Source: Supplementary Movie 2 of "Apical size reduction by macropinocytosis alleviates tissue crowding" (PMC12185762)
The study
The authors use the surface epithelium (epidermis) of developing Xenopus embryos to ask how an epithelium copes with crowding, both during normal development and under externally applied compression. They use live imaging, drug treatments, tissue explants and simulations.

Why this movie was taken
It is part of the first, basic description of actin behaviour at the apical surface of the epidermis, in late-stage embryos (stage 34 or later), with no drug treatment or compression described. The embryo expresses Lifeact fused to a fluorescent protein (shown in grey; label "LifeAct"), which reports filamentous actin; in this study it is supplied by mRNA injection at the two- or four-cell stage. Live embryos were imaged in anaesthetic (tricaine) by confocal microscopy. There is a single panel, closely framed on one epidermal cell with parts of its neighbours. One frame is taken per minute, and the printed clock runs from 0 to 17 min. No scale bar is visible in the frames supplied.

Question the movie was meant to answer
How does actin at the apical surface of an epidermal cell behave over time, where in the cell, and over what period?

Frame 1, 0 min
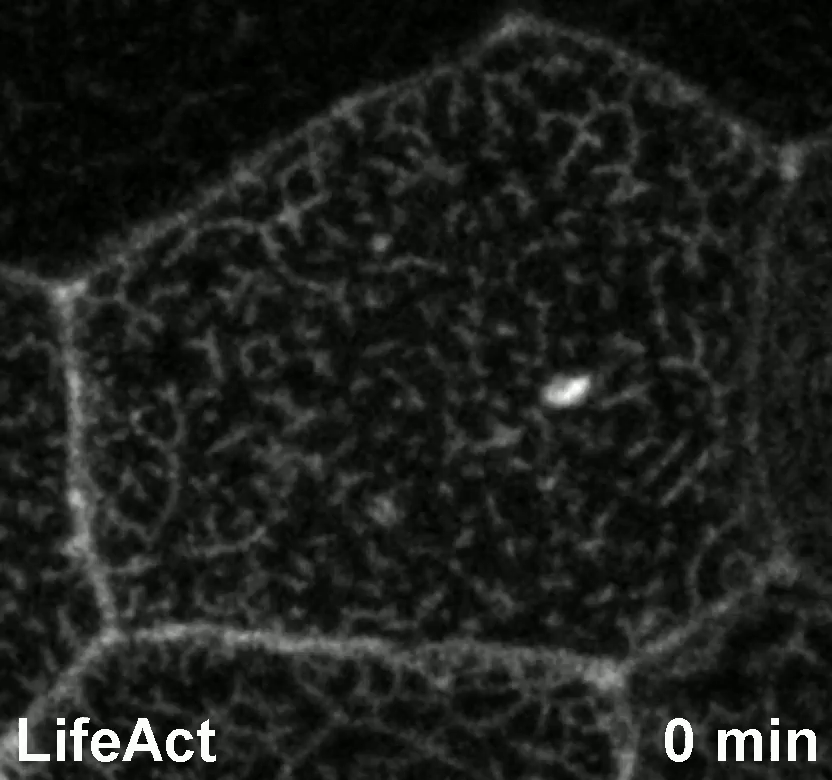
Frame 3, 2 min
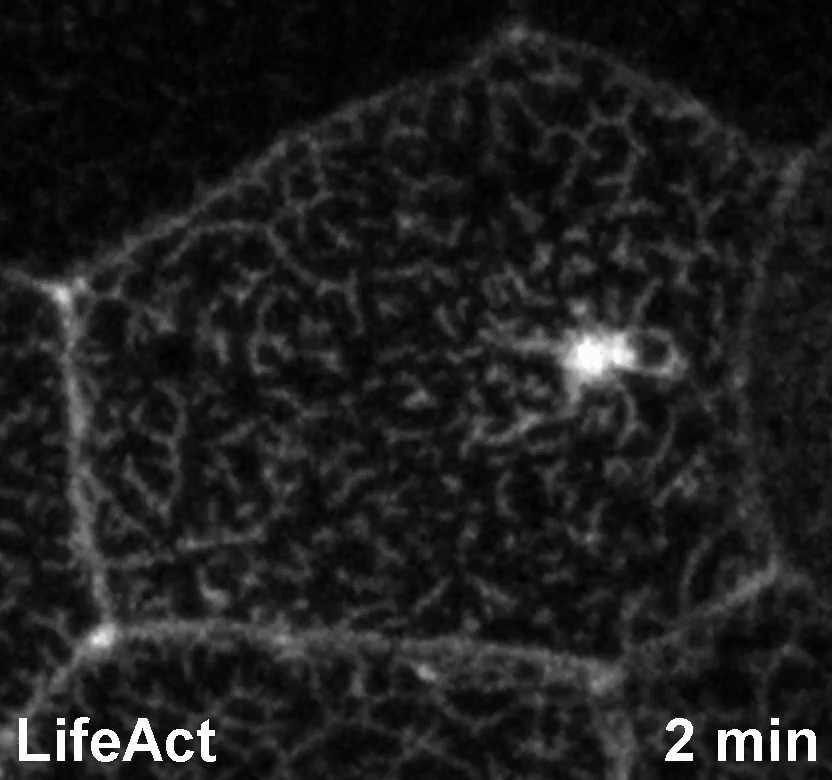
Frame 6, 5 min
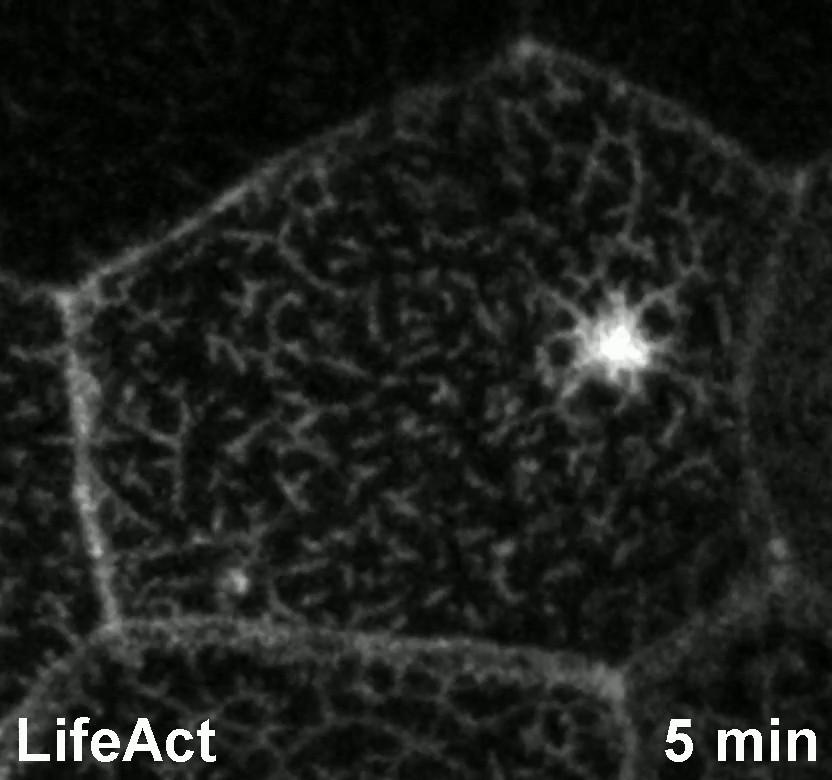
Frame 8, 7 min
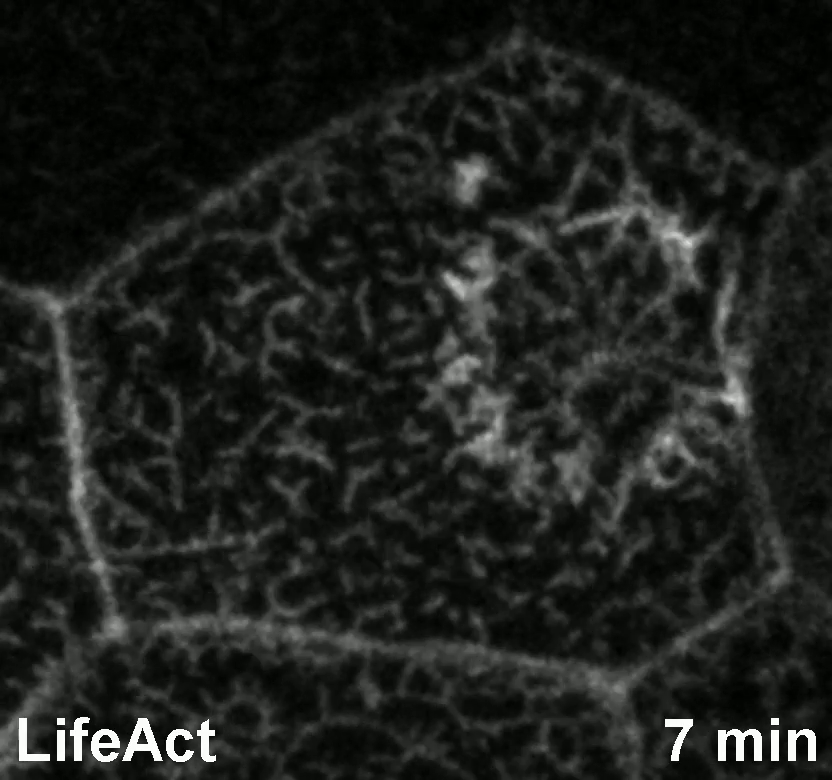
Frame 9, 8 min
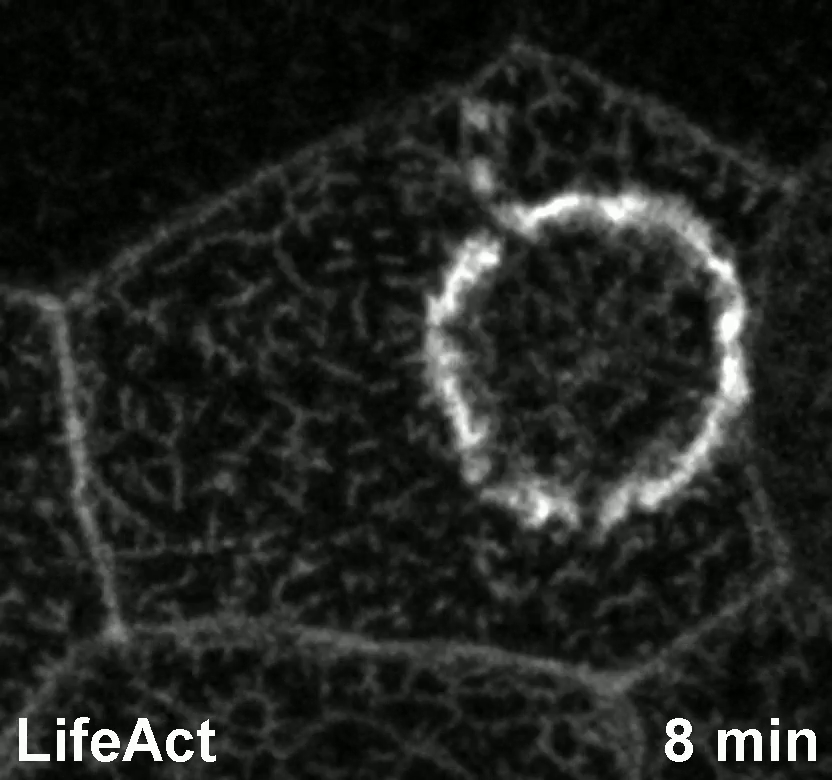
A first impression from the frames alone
The apex shrinks during ring closure and stays smaller after the F-actin has gone. Seen: apical area changes little while the aster forms and the ring expands. It falls mainly during closure and compaction (frames 9-13) and has barely recovered by frame 18, although the focus is gone and the medial mesh is back. Known: macropinocytosis removes surface membrane, and ratcheted apical constriction holds area loss between pulses. Inference: the area lost is similar to the area the ring enclosed, so the event may swallow surface membrane and shrink a crowded cell's apex without extrusion or division. Alternatives are slow viscoelastic recovery, a neighbour expanding into the space, or tilt and doming of the tissue.

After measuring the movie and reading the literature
Skin cell swallows surface and stays smaller
A frog skin cell loses about a fifth of its outer face as an actin ring closes on it and is still smaller when the movie ends about five minutes later, which is the effect the source paper itself reports and measures.

Missing tests first. I could not test membrane loss directly, correct for tilt, or follow an inhibitor, and my attempt to measure a group of uncompressed cells in Movie 3 failed because the outlines were unstable. What I measured is apical area; the cause is taken from the paper.

The one cell in this movie does shrink, when the first reader said it did. Its apex holds about 95% of its starting area to frame 9, drops to 77% by frame 13 as the ring closes, and is 78% at frame 18, when the actin focus has gone and the mesh is back. Random tracing error is about 1%, and a consistent bias would be about 3%. The six corners alone give 97%, 83% and 82%. Against a fully held loss, both measures rise by 2-5 points from frame 16 to 18, and the movie then ends.

The effect repeats. In Movie 4 the 1 host cell falls to about 0.83 and stays there. In the compressed embryo of Movie 9, 112 of 131 event cells were smaller shortly after the event, against 17 of 57 quiet cells. Not all agree: 19 event cells did not shrink, 8 of them grew by over 3%, and the median crept from 0.917 back to 0.938, with 99 of 131 still below baseline at the end of the window. More than half of the quiet cells grew, as passive stretching would give; that is inference.

The lost area is about 0.8 of the ring area here and about 0.6 in Movie 4, so 'similar' is fair and 'equal' is not. The best explanation is that the closing ruffle takes membrane in: the paper shows it (Fig. 1i), and dextran enters in 5 of 5 panels of Movie 7. Myosin around the ring probably pulls too.

None of this is new. It is the title of the source paper. Fig. 3b plots the lasting loss over 15 minutes with flat controls, Fig. 3c the relation to ruffle size (r2 0.398), Fig. 3g the contrast with extrusion. Fig. 1b is this event. Supplementary Fig. 1a includes one cell losing about a quarter, as here; S3g and Fig. 5 cover compression and Amiloride. An endocytosis model of apical constriction (PMC12005724) is the nearest other paper opened. The first reader reached the paper's own conclusion independently; as a discovery it scores low.

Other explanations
1. Contraction with slow viscoelastic recovery, without membrane loss (about 15% as contributor, 4% as sole cause). For: myosin outside the ring; slight recovery in the main movie and in Movie 9. Against: Fig. 3b is still about 0.91 at 15 min; dextran and membrane are taken in. I did not test it directly.
2. Neighbour expanding into the space (under 3% as cause). For: the right-hand neighbour bulges in, and 31 of 57 quiet cells in Movie 9 grew over 3%, so neighbours do take up space. Against: timing follows the ring, other edges of the host also move in; growth reads better as passive stretching (inference).
3. Tilt, doming or drift (under 3%). For: single plane, no neighbour wholly in view. Against: ring-timed change; one small neighbour in Movie 4 stays at 0.98-1.05; the paper's controls are flat.
4. Segmentation artefact from the bright ring (under 2%). Against: vertex-only polygon and a separate E-cadherin channel agree.

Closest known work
PMC12185762 (source, opened): same event, loss, persistence, ruffle-size correlation and interpretation. Nothing substantive is left as new; this cell's 18-22% exceeds the mean but is within the single-cell range of S1a. PMC12005724 (opened, passages): a model in which endocytosis lowers apical elastic reference size and drives apical constriction, and a discussion citing work where impaired endocytosis lets pulsed cells spring back; simulation of a cell sheet, and no macropinocytosis in the passages returned. PMC3753550 (not opened, abstract): tubular endocytosis remodels the Drosophila apical surface; a different route. PMC3077405 (not opened, abstract): endocytosis and recycling modulate cell shape in dorsal closure.

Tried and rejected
Automatic edge paths in the main movie missed the curved right edge; replaced by hand tracing. First Movie 4 watershed leaked; the second is sound from frame 5 but leaks slightly at the left edge in frames 1-4. The frame-9 ring was open, so its fill failed. First Movie 9 analysis used several control windows per cell and included the caption strip (156 events, 154 windows); replaced by one window per cell with the strip removed. A first rerun returned no output and one script errored. Movie 3 segmentation split cells and changed frame to frame: only 2 events and 3 quiet cells, 1 of 2 events smaller and 2 of 3 quiet cells smaller, the quiet curve swinging 0.82-1.17. That is no test either way, so an uncompressed group was not measured by me.

